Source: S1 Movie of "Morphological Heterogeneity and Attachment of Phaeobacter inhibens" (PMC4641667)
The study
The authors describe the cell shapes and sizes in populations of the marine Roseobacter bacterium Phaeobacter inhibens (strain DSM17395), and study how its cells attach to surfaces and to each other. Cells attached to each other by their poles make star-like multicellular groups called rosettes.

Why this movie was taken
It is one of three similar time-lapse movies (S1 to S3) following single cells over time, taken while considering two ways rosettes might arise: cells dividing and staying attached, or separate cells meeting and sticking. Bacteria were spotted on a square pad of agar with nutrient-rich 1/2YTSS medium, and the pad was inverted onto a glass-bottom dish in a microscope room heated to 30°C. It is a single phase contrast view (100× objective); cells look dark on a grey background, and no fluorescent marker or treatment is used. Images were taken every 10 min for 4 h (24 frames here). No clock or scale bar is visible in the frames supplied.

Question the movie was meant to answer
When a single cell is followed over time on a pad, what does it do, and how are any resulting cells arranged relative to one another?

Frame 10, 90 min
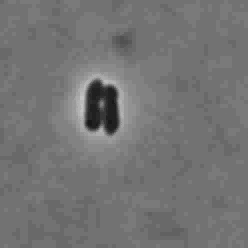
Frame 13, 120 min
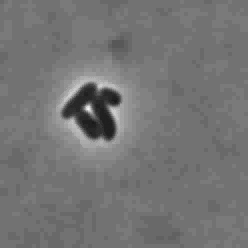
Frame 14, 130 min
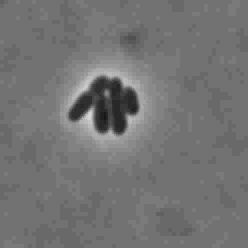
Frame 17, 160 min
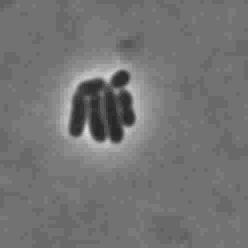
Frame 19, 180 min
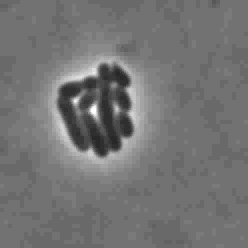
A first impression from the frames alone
One long cell seems to shed short daughters repeatedly from its newer-pole end while keeping the older pole. Seen: this lineage cuts off a short cell at 100-110 min and a small oval at 150-160 min. Another end body is distinct by 190 min, and an end segment by 220 min. All come from the same end, and the long remainder persists. Tracing poles from the first division, that end carries the newer pole at the first two splits. The off-centre split of the neighbouring inner cell (170-180 min) also puts the short product at the newer-pole end. Inference: this may be mother-cell-like, pole-biased division (as in Caulobacter-type asymmetry) or serial budding, rather than random septum errors, and it could generate the size variation. Against it: the bent outer cell's shorter arm holds the older pole, and a short body appears at the opposite end of the central row by 220 min. The 190 and 220 min events are partly overlapped.

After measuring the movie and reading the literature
Two short daughters, but no proven shedding pole
One bacterium in this small colony divides off-centre twice in a row from the same end, but later pieces cannot be traced to that end, and five of six second divisions scored across three movies are nearer to the middle, so a pole that repeatedly sheds small daughters is suggested by one lineage and not shown.

The proposal is that one long Phaeobacter cell keeps its old pole and repeatedly releases short daughters from its newer pole. Two of four claimed events hold; a fixed shedding pole is not shown. Wall age and polarity markers, which the cause needs, are absent from these movies.

After the founder's near-central division, the sisters fold side by side, so the new poles are known. The lower sister then divides with 0.30 of its length in the newer-pole daughter, and forty to fifty minutes later its long remainder cuts off an oval of 0.27-0.29 from the same end; jittered re-measurement keeps both clearly off-centre.

The later events are weaker. The end body seen by 190 min lies in line with the neighbour's row, which touched the long cell one frame earlier, and growth does not decide between them. It appears across an interval where all three movies jump in area together, as a longer gap or refocus would give. At 220 min the upper segment is about 32 px, not short, while a 15-22 px body lies at the opposite, oldest-pole end. If that body belongs to the long cell, the persistent remainder does not keep the old pole. Overlap leaves this open.

Six second divisions, two per movie, can be scored by pole. The newer-pole daughter's share is 0.46, 0.30, 0.41, 0.51, 0.53 and 0.44: mean 0.44, not different from one half (p = 0.14). No cell in S2 or S3, zero of two movies, is seen shedding short daughters serially. Measurements against my reading are these: three of six shares lie clearly below one half and none clearly above, and all three well-resolved short cuts in S1 fall at the newer pole (p = 0.25). With six cells, a mean shift of 0.12 would be found 77% of the time and 0.05 only 21%. A weak bias is therefore open.

I favour variable septum position (about 60%) over newer-pole bias (about 25%). Distinct budding is less likely, since in both resolved events the piece is cut from an end already near full width.

The paper uses the movies only to argue that rosettes do not form by division, but its Fig 3 counts long septated cells with a short piece opposite the polysaccharide pole. In Dinoroseobacter shibae, large cells bud from one or both poles. What is left as new is one traced lineage and six scored divisions. Scoring lectin-marked poles against septum position in many lineages would settle it.

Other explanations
A. Newer-pole-biased unequal division (mother-cell-like): about 25%. For: 3 of 6 clearly below 0.5, 0 of 6 clearly above; 3 of 3 clean short cuts at the newer pole; Fig 3. Against: mean not different from 0.5 (p = 0.14); 3 of 6 are compatible with equal; possible old-pole pieces in B1 and A1.
B. Budding from one or both poles as a distinct mode, as in Dinoroseobacter shibae: about 10%. For: pieces at both ends of B1. Against: in 2 of 2 resolved events (B, B1) the piece is cut from an end already at about full width, with no narrow bud growing out (f10-f11, f15-f16); ten-minute sampling could miss a brief stage.
C. Other causes, such as bending or crowding: about 5%. The first unequal cut occurs with two cells present; force is not measurable here.
D. Tracking or overlap error for the 190 and 220 min events: a qualifier that can hold with any of these. For the 190 body, A1 fits at least as well as B1.

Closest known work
Nearest opened: PMC4641667 (source) - static short septated end opposite the polysaccharide pole in P. inhibens, no lineage or pole age. PMC4046655 (passages opened) - D. shibae, another Roseobacter: small cells divide by binary fission, large cells bud from one or both poles; heterogeneity depends on quorum sensing and CtrA. Same: large cells giving short products at an end. Differs: species; no pole-age lineage in the passages read. LEFT AS NEW: one P. inhibens lineage with two successive off-centre cuts at the pole-traced newer end, plus six pole-scored divisions.
PMC12130487 (passages opened): Rhodobacter capsulatus elongates unidirectionally from midcell, R. sphaeroides bidirectionally; concerns growth, not septum offset. PMC4886583 (passages opened): links D. shibae pleomorphism to quorum sensing. PMC3834844 (Patzelt 2013, D. shibae division modes): not available. PMC11134071 (Caulobacter size partitioning): abstract listing only. PMC4127530: opened by search words, no match.

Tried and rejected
Septum position one frame before a visible neck was unreliable (S2 L f12, S2 R f11, S3 R f13 gave 0.33-0.76), so constricted frames were used, then re-measured with jittered paths, thresholds and blur. The oval's sibling as source of the 190 min body was judged unlikely on growth (x1.77), unless there were a longer gap with hidden overlap. B1 against A1 as source could not be decided. Straightened B1 profiles at f21-f24 show steps at both ends but with overlap. Third-generation splits in S2 and S3 were not pole-scored because cells rotate between frames; lengths were 28/24, 13/19, 21/33, 23/25 and 25/18 px. The paper gives a liquid doubling time near 3 h while clone area doubles in 67-77 min; this was not pursued.

